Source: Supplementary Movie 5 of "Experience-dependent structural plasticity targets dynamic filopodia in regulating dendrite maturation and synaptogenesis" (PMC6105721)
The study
The authors image ventral lateral neurons (LNvs), which receive input from the larval photoreceptor axons, in intact brain explants. They use live imaging to follow the fine branches of the dendritic arbor at different larval ages, light conditions and genotypes.

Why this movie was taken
It is one of a set of single-neuron recordings at different ages; this one is 120 h after egg laying (AEL; 3rd instar), reared in 12 h light:12 h dark (LD). One LNv is labelled by FLP-out with membrane-tagged CD8:GFP, shown in red. White spheres are branch tips, marked manually and tracked in 3D; thin coloured lines are tip trajectories, colour-coded by time (bar at bottom right). Single panel, maximum intensity projections of two-photon stacks, 1 min per frame, ten time points played twice (20 frames). The clock runs from 0:00:00 to 0:00:09; its last digits count frames, that is, minutes. Scale bar 5 µm.

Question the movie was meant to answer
At this age, which branch tips move during the recording, in what direction, how far and how often, and do any appear or disappear?

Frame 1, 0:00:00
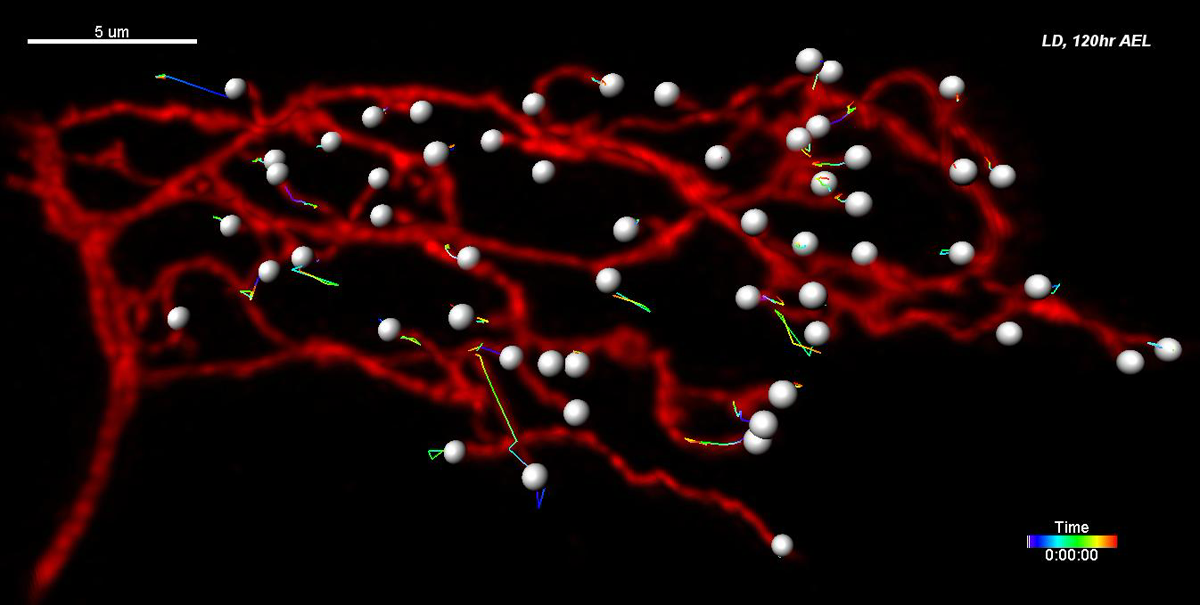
This single LNv, a visual and circadian neuron of the larval brain, holds a branched dendritic arbor in the neuropil where photoreceptor axons from the larval eye end (PMC5577918). CD8:GFP coats its plasma membrane, outlining both the thick neurite at one side and the thinner branches that spread from it, but it does not show cytoskeleton or synapses. In growing dendrites generally, actin-rich terminal filopodia extend and retract within minutes to sample possible partners; branches that make contacts tend to be stabilised, the rest withdrawn. The recording asks how much of this exploration remains in the late third instar, near the end of larval growth.

At this first time point the arbor is already elaborate, with long, continuous main branches and about 55 marked tips, many on short side twigs close to a parent branch. The tracks, already drawn for the whole recording, preview what follows: many tips have little or no visible path, several wander about a micrometre or two, and one near the lower arbor travels roughly 5 µm. This suggests a largely settled arbor with a mobile minority of tips, probably filopodia-like terminals. Whether they extend, retract, appear or vanish must be judged from later frames.

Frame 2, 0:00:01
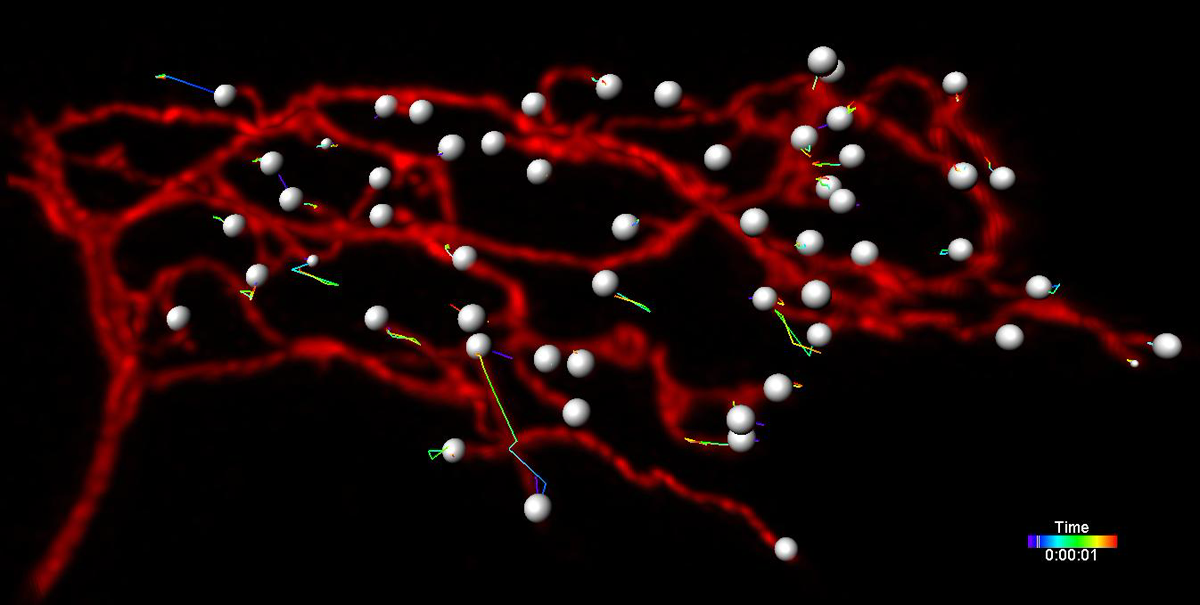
Over this minute, the LNv keeps its main dendrites in place while several terminal twigs remodel, some growing and others withdrawing. The lower tip with the long track extends about 1 µm farther from the arbor, and a CD8:GFP-labelled process now fills in behind it. In the proximal arbor, nearer the thick neurite, a clear twig loses about 0.8 µm: its tip draws back along its own path, and the membrane that lined that path is gone. Farther out, a curved twig shortens by about 0.5 µm and the neighbouring tip moves inward by about 0.7 µm. A tip in the central arbor moves about 1 µm, and membrane signal along its path falls, so it probably withdrew too.

These tips move in different directions beside stationary branches, which argues against drift of the explant. Local actin assembly probably drives the extension, and disassembly or contractile pulling the withdrawal, though neither is labelled. Most other tips barely move, supporting a mobile minority. Three tip marks shrink sharply, but at the far distal one the labelled branch still reaches the mark, so a small mark does not by itself mean a lost branch.

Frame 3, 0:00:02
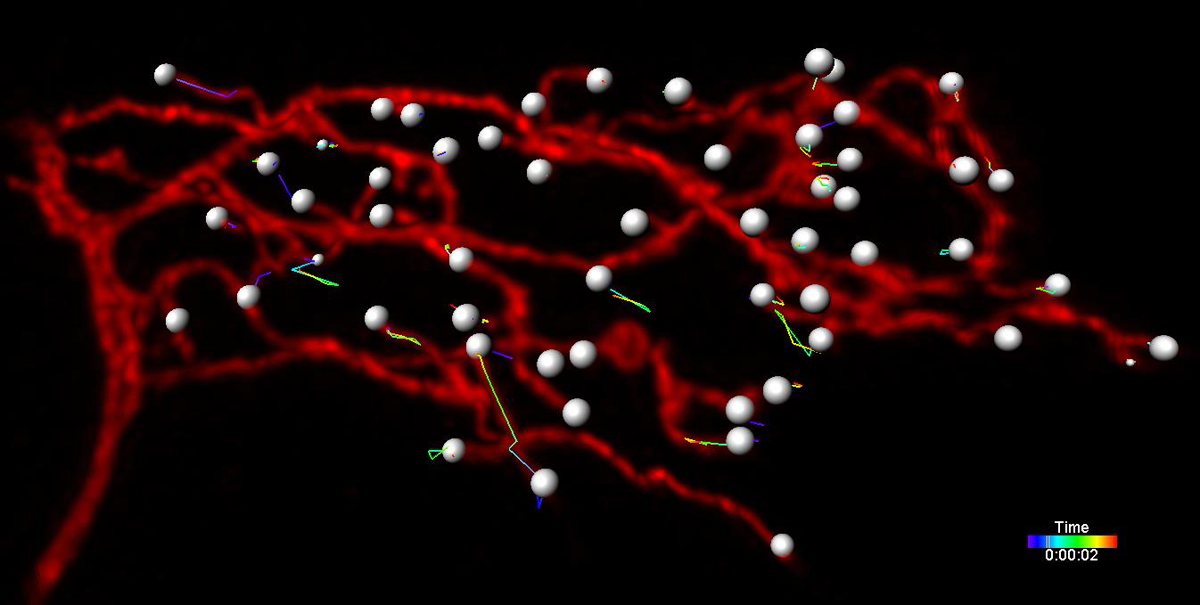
Individual LNv terminals now show how quickly their growth can start and reverse. Near the thick neurite, on the arbor's upper edge, a twig shoots outward by roughly 1.9 µm in one minute, with a faint CD8:GFP-labelled process trailing its tip where there was none before. The lower tip that had just advanced instead pulls back about 0.8 µm. That reversal suggests its first extension was exploratory and had not been held by a stable contact, although no partner or synapse is labelled. A switch in the balance between actin assembly at the tip and its disassembly or rearward pull would probably explain both behaviours.

Smaller movements of about half a micrometre occur in a few other twigs, including one on the distal arbor that moves outward, and the proximal twig that was shortening draws in a little more. The main dendrites and most tips stay put, so remodelling remains local. The three shrunken tip marks persist; the far distal one still sits on the end of a labelled branch.

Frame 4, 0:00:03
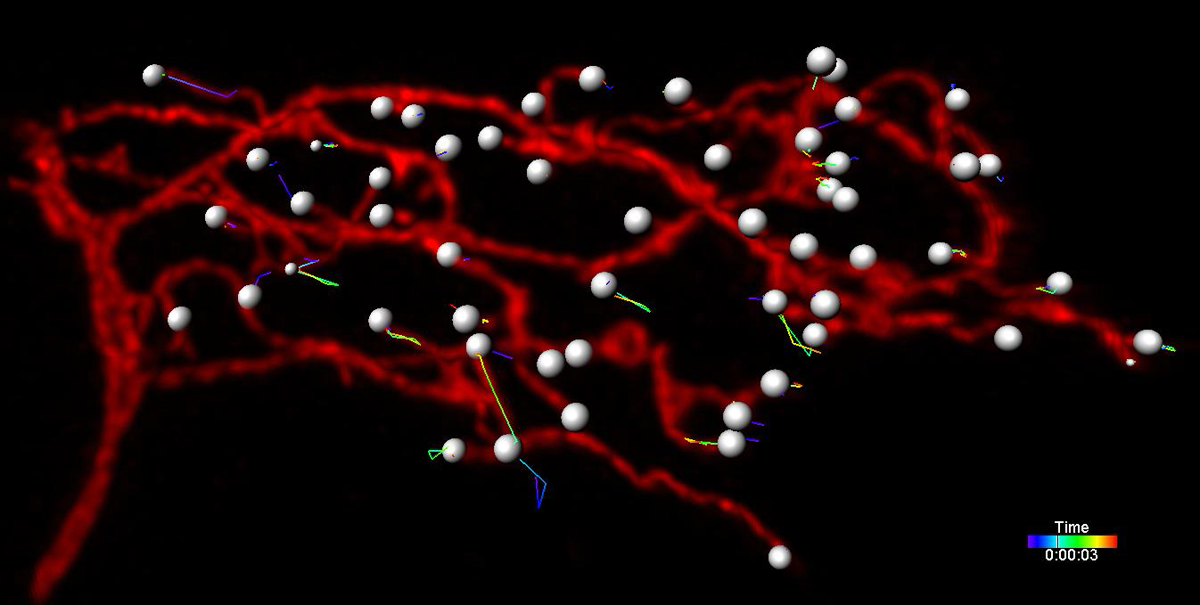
The LNv is now withdrawing its most adventurous terminal. The lower tip, which began to reverse a minute ago, pulls back another 1.5 µm, about twice the previous step, and now overlies the lower dendrite. That dendrite may not be its parent: a labelled process continues past it toward a higher dendrite along the course still ahead of the tip, so much of the twig may remain. The withdrawal fits an exploratory process that found no stabilising contact; loss of actin support plus rearward pull would probably suffice. The upper-edge twig, by contrast, keeps its gain and adds only about 0.3 µm, so its growth has slowed rather than reversed.

Distal twigs join in on a smaller scale: one on the outer loop draws back about 0.5 µm, the farthest tip retreats by a similar distance, and another moves about 0.6 µm away from the loop's shaft with faint membrane behind it, so it is extending. Nearby tips hold still, so neighbouring terminals are regulated separately. One shrunken mark in the proximal arbor shifts about 0.9 µm along its branch, so that tip was still being followed.

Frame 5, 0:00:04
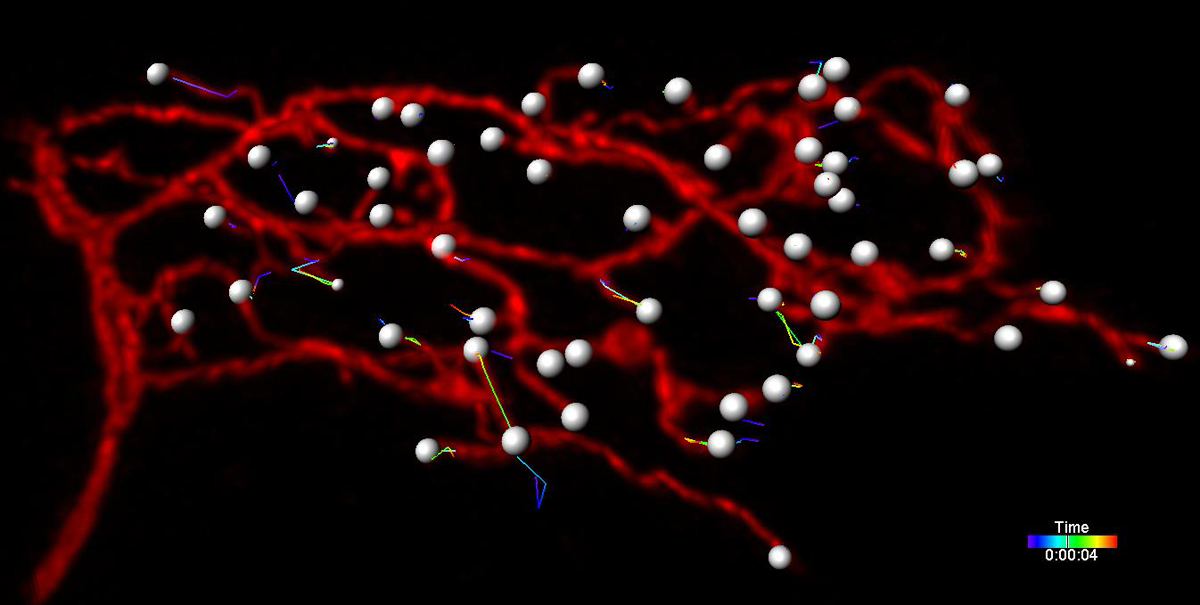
The LNv now sends out two new exploratory twigs while its main dendrites stay in place. In the central arbor, a tip that sat against its parent branch moves about 1.6 µm away in one minute; in the proximal arbor, nearer the thick neurite, another does the same by about 1.5 µm. A CD8:GFP-labelled process appears behind each tip where the space had been dark, so this is growth rather than a swing. Rapid actin assembly in filopodium-like tips is a probable cause: in fly sensory neurons, a local burst of actin assembly immediately precedes such outgrowths (PMC12516318). The proximal tip carries one of the shrunken marks, so a small mark can sit on a growing twig. The twig left of the lower mobile tip also lengthens by about 0.8 µm, and the farthest distal tip pushes out after its retreat, another quick reversal.

Other terminals shorten: two neighbouring twigs on the lower central arbor each draw back about 0.5 µm. The long lower tip nearly pauses. Its remaining track follows a faint process up to a higher dendrite, which is the likelier parent; the tip probably only overlaps the lower branch in projection.

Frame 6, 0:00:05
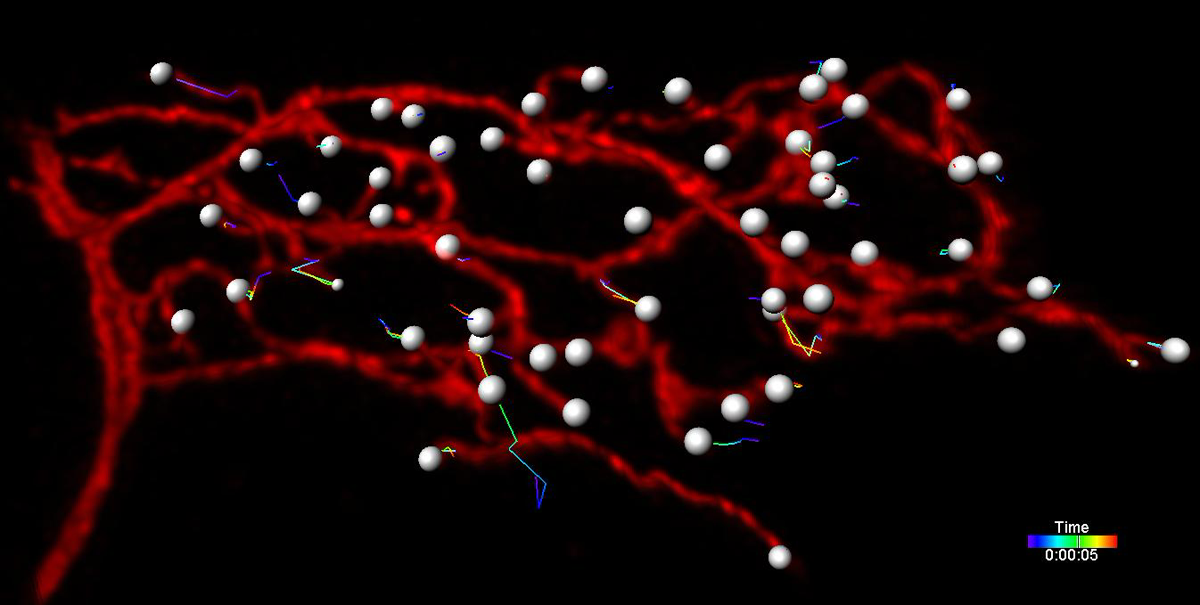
The LNv spends this minute both withdrawing and extending terminals. The lower tip resumes its retreat after the near pause, crossing beyond the lower dendrite and moving about 1.7 µm along the faint process toward the higher one, as expected if the higher dendrite is its parent. Its retraction therefore proceeds in bursts, probably as rearward pull or actin disassembly alternates with brief adhesion.

On the distal side, the neuron launches another twig: a tip sweeps about 1.6 µm across a previously dark gap, and a curved CD8:GFP-labelled process now runs back from it to the branch it left. This is outgrowth, probably by the same rapid actin assembly as in the two twigs that emerged a minute ago. Those two keep their length; whether contacts hold them cannot be seen. The curved distal twig nearby loses a further 0.7 µm, so neighbouring terminals do opposite things at once. The loop twig that moved outward earlier returns toward the shaft by a similar distance, so that extension was short-lived, and one of the lower central twigs shortens by another 0.6 µm. The upper-edge twig holds. One shrunken mark near the thick neurite regains full size without a visible change in its branch.

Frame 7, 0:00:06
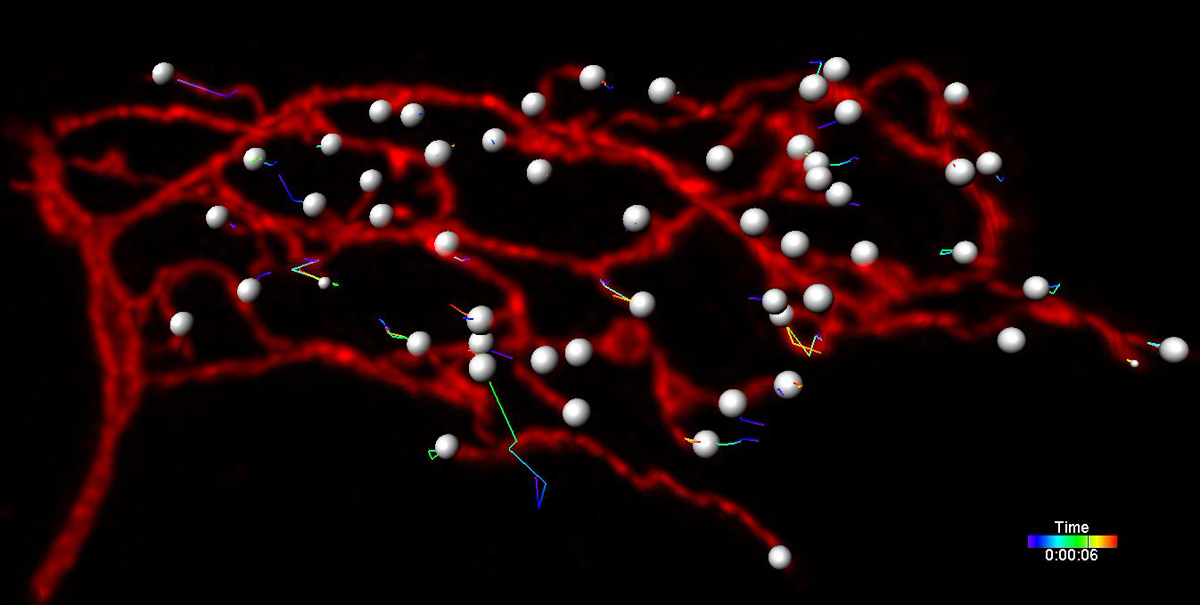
The LNv continues to withdraw its longest mobile twig, but more slowly. The lower tip moves only about 0.7 µm, less than half its previous step, and now lies beside the higher dendrite with little membrane-labelled process left between them. This strengthens the case that the higher dendrite is its parent. The retraction is probably slowing because little protrusion remains to pull in.

The twig to its left also reverses: its tip draws back about 0.6 µm toward its branch, cancelling much of the lengthening seen two minutes ago. The new proximal twig starts to shorten as well, losing about 0.4 µm. Like the loop twig earlier, these grew only briefly, so extension alone does not commit the neuron to a lasting branch. Along the upper arbor, another tip advances about 0.5 µm away from its branch.

The curved distal twig stops shortening, the new central twig keeps its length, and the newly launched distal twig is still out, its curved process still labelled. Most other tips shift by no more than about 0.2 µm, too little to count as remodelling, and the main dendrites hold still.

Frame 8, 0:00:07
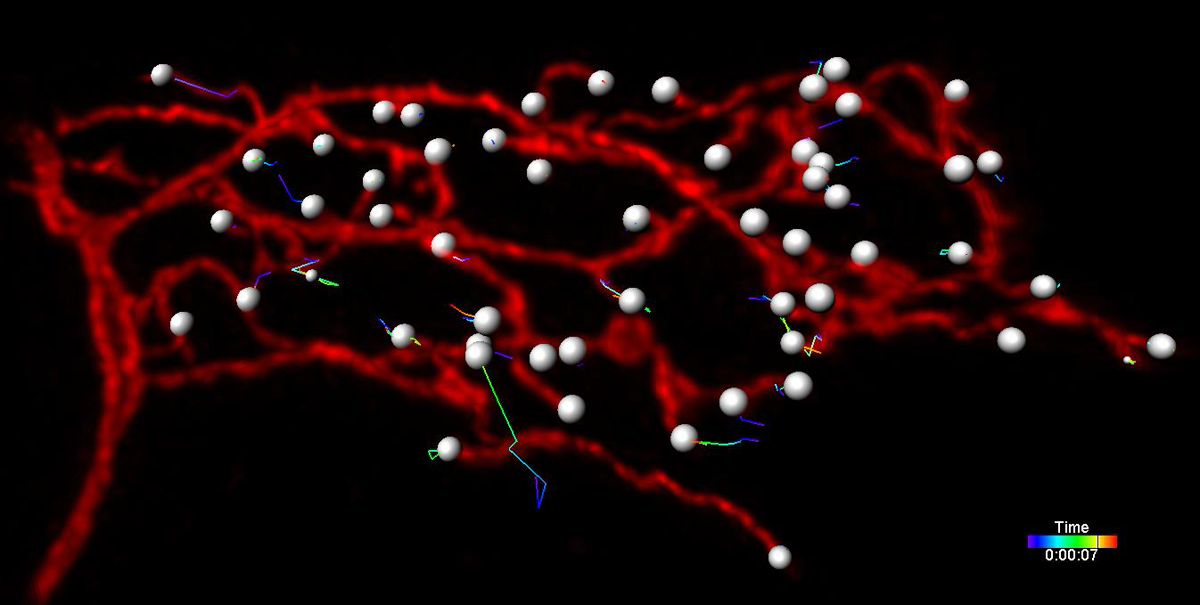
The LNv now regrows one twig it had withdrawn while pulling in others it had just sent out. On the lower central arbor, the twig that shortened over two minutes and then paused moves out again by about 0.5 µm. Retraction therefore does not necessarily eliminate a site: the base probably keeps enough actin machinery to launch another protrusion.

Elsewhere withdrawal dominates. The distal twig launched two minutes ago pulls back about 0.8 µm toward its base, and the membrane beyond its tip disappears. The new proximal twig shortens by another 0.4 µm and the new central twig by about 0.3 µm, so all three recent outgrowths are now retracting. The curved distal twig resumes shortening after its one-minute pause, losing about 0.7 µm, so it too retracts in bursts. The long lower twig creeps in by only about 0.3 µm and its tip now overlaps the higher dendrite, consistent with retraction nearing its end. The farthest distal tip retreats by a similar distance, reversing once more. The main dendrites remain in place.

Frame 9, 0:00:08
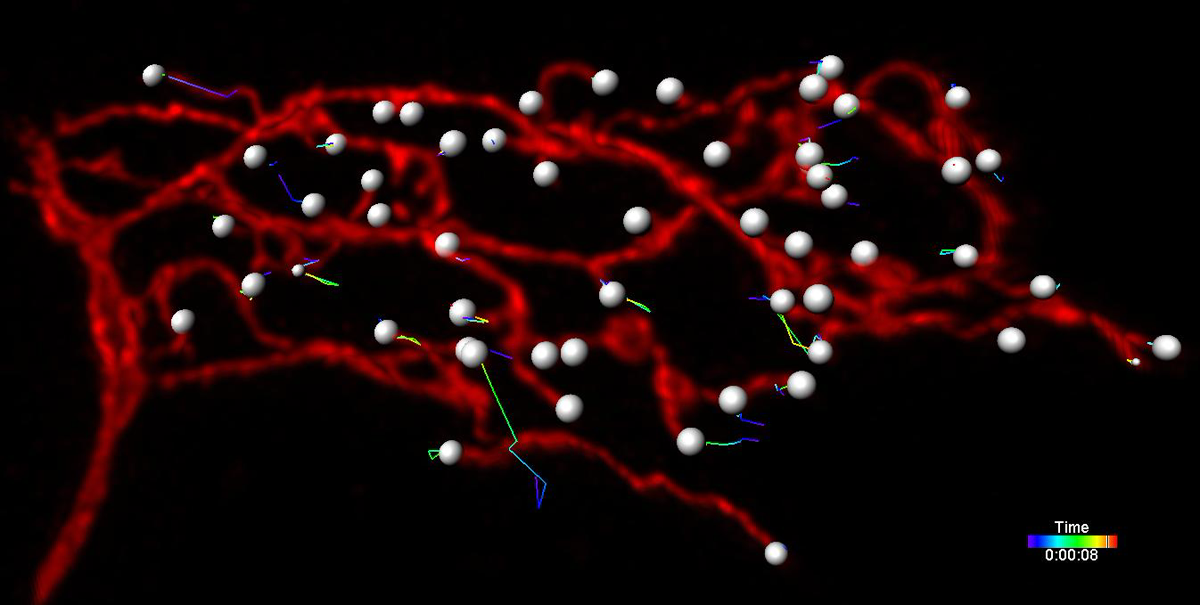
The LNv switches activity between terminals: the twigs that recently grew are pulled in, while nearby tips advance. The central twig that grew four minutes ago draws back about 0.6 µm toward its parent dendrite, continuing the retraction that began last minute. The proximal twig that grew with it returns almost to its base, and the distal twig retracts a further 0.9 µm to about where it set out, leaving the gap it crossed dark again. All three had held most of their length for a minute or more and then yielded, which suggests that a pause alone does not mean a lasting contact.

Two neighbouring tips on the lower central arbor move about 0.5 and 0.8 µm away from their dendrites, probably by renewed actin assembly. Both had shortened earlier, so the neuron is growing again from sites it had partly withdrawn. The long lower twig has essentially stopped against its parent dendrite, as expected if retraction is nearly complete.

In a crowded distal cluster, one tip mark is no longer separately visible; overlap or branch loss could explain this. The main dendrites stay put.

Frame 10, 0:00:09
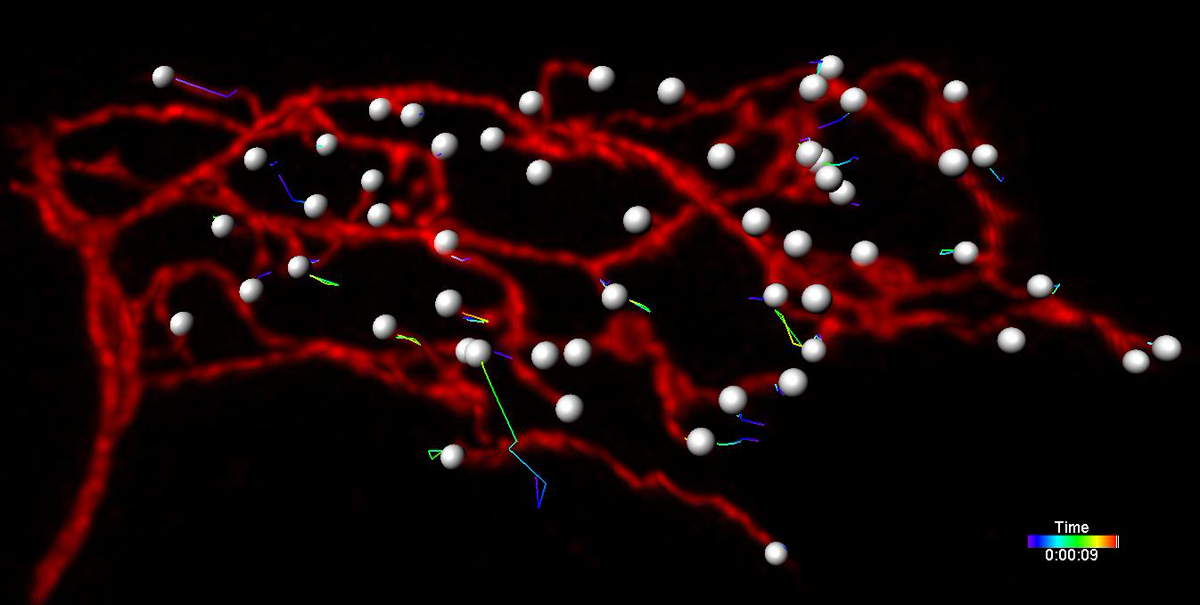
The LNv ends the recording with its terminals mostly quiet and one twig on the lower central arbor still growing. That tip moves about 0.5 µm farther from its parent dendrite, continuing last minute's advance with faint CD8:GFP-labelled membrane behind it, so actin assembly probably persists there. The three twigs that had grown out and been withdrawn, central, proximal and distal, all nearly stop, and the long lower twig stays against its probable parent. The curved distal twig no longer shortens; its slight outward shift is too small to call regrowth.

The mark missing from the distal cluster is partly visible again beside its neighbours, which favours overlap over branch loss. The two remaining shrunken marks return to full size, one on a branch end that stayed labelled throughout and the other at the base of the withdrawn proximal twig.

Over these nine minutes, the neuron kept its main dendrites while a minority of terminals extended, reversed or retracted independently. The distal and proximal twigs came out of dark space and went back into it within minutes, and no new long-lived branch was seen. The arbor looks largely stable but still locally exploratory; testing whether contacts or light set that balance needs other experiments.

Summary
This LNv has a dendritic arbor in the region where larval photoreceptor axons reach it. CD8:GFP shows its membrane, not actin, microtubules or synapses. During the nine minutes (the clock's last digits), its main dendrites stayed in place while a minority of terminals lengthened or shortened independently, probably by local actin assembly, disassembly and rearward pull.

An upper-edge twig grew about 2 µm by 0:02 and held that gain. The longest mobile twig extended at 0:01, reversed at 0:02, and withdrew about 5 µm in bursts, stopping near its probable parent by 0:08. A curved distal twig withdrew about 2 µm, also in bursts, and a proximal twig about 1.5 µm, mostly at 0:01. Three twigs grew about 1.5 µm within a minute, one central and one proximal at 0:04 and one distal at 0:05; all had largely or fully withdrawn by 0:08. Another central tip shortened at 0:04 and grew more than 1 µm after 0:07. In other growing dendrites, such motility samples partners; that role is plausible here but untested.

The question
The movie answers this partly. It is clear on movement: of about 55 tips, roughly 40% moved by at least 0.5 µm in some minute, both outward and inward, and several reversed. Most of these steps were 0.5–1 µm per minute; the largest reached 1.9 µm. The typical tip moved only about 0.1 µm. Frames 0:02, 0:04, 0:05 and 0:07 show this best.

On appearance and disappearance, the membrane shows two twigs emerging from dark space and vanishing again (proximal, 0:04–0:08; distal, 0:05–0:08), and a central one that left at most a short stub. Their tip marks stay at the base before and after, so the marks alone do not record these events. No lasting new branch was seen, and loss of a long-standing branch was not established. Three marks shrank at 0:01 and regained size, one at 0:05 and two at 0:09; one sat on a branch end that stayed labelled and another on a growing twig, so mark size does not report branch loss. One neuron, projected and sampled once a minute, cannot give a rate for this age.

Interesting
A twig on the lower central arbor withdrew about 1.2 µm at 0:04 and 0:05, then grew back at 0:07 and 0:08 to nearly its starting position. The LNv may retain a site competent for protrusion after withdrawal. Confidence is moderate, since this is one twig. Co-imaging an actin reporter, with faster and longer recording, would test whether actin persists at the base.

The longest twig withdrew unevenly, nearly pausing at 0:04 between steps of about 1.5 µm. Brief adhesion may resist a steady pull, or the pull itself may be intermittent. I am fairly sure of the pause but unsure of its cause. Labelling photoreceptor terminals and inhibiting myosin II would help separate these.

A rounded swelling on a central dendrite keeps a dimmer centre inside a brighter rim, most clearly at 0:03, and seems to enlarge during the first minutes. It could be a varicosity outlined by its membrane, a small membrane loop, or overlapping branches in projection. Confidence is low. The original 3D stacks, with microtubule and mitochondrial markers, would distinguish these.

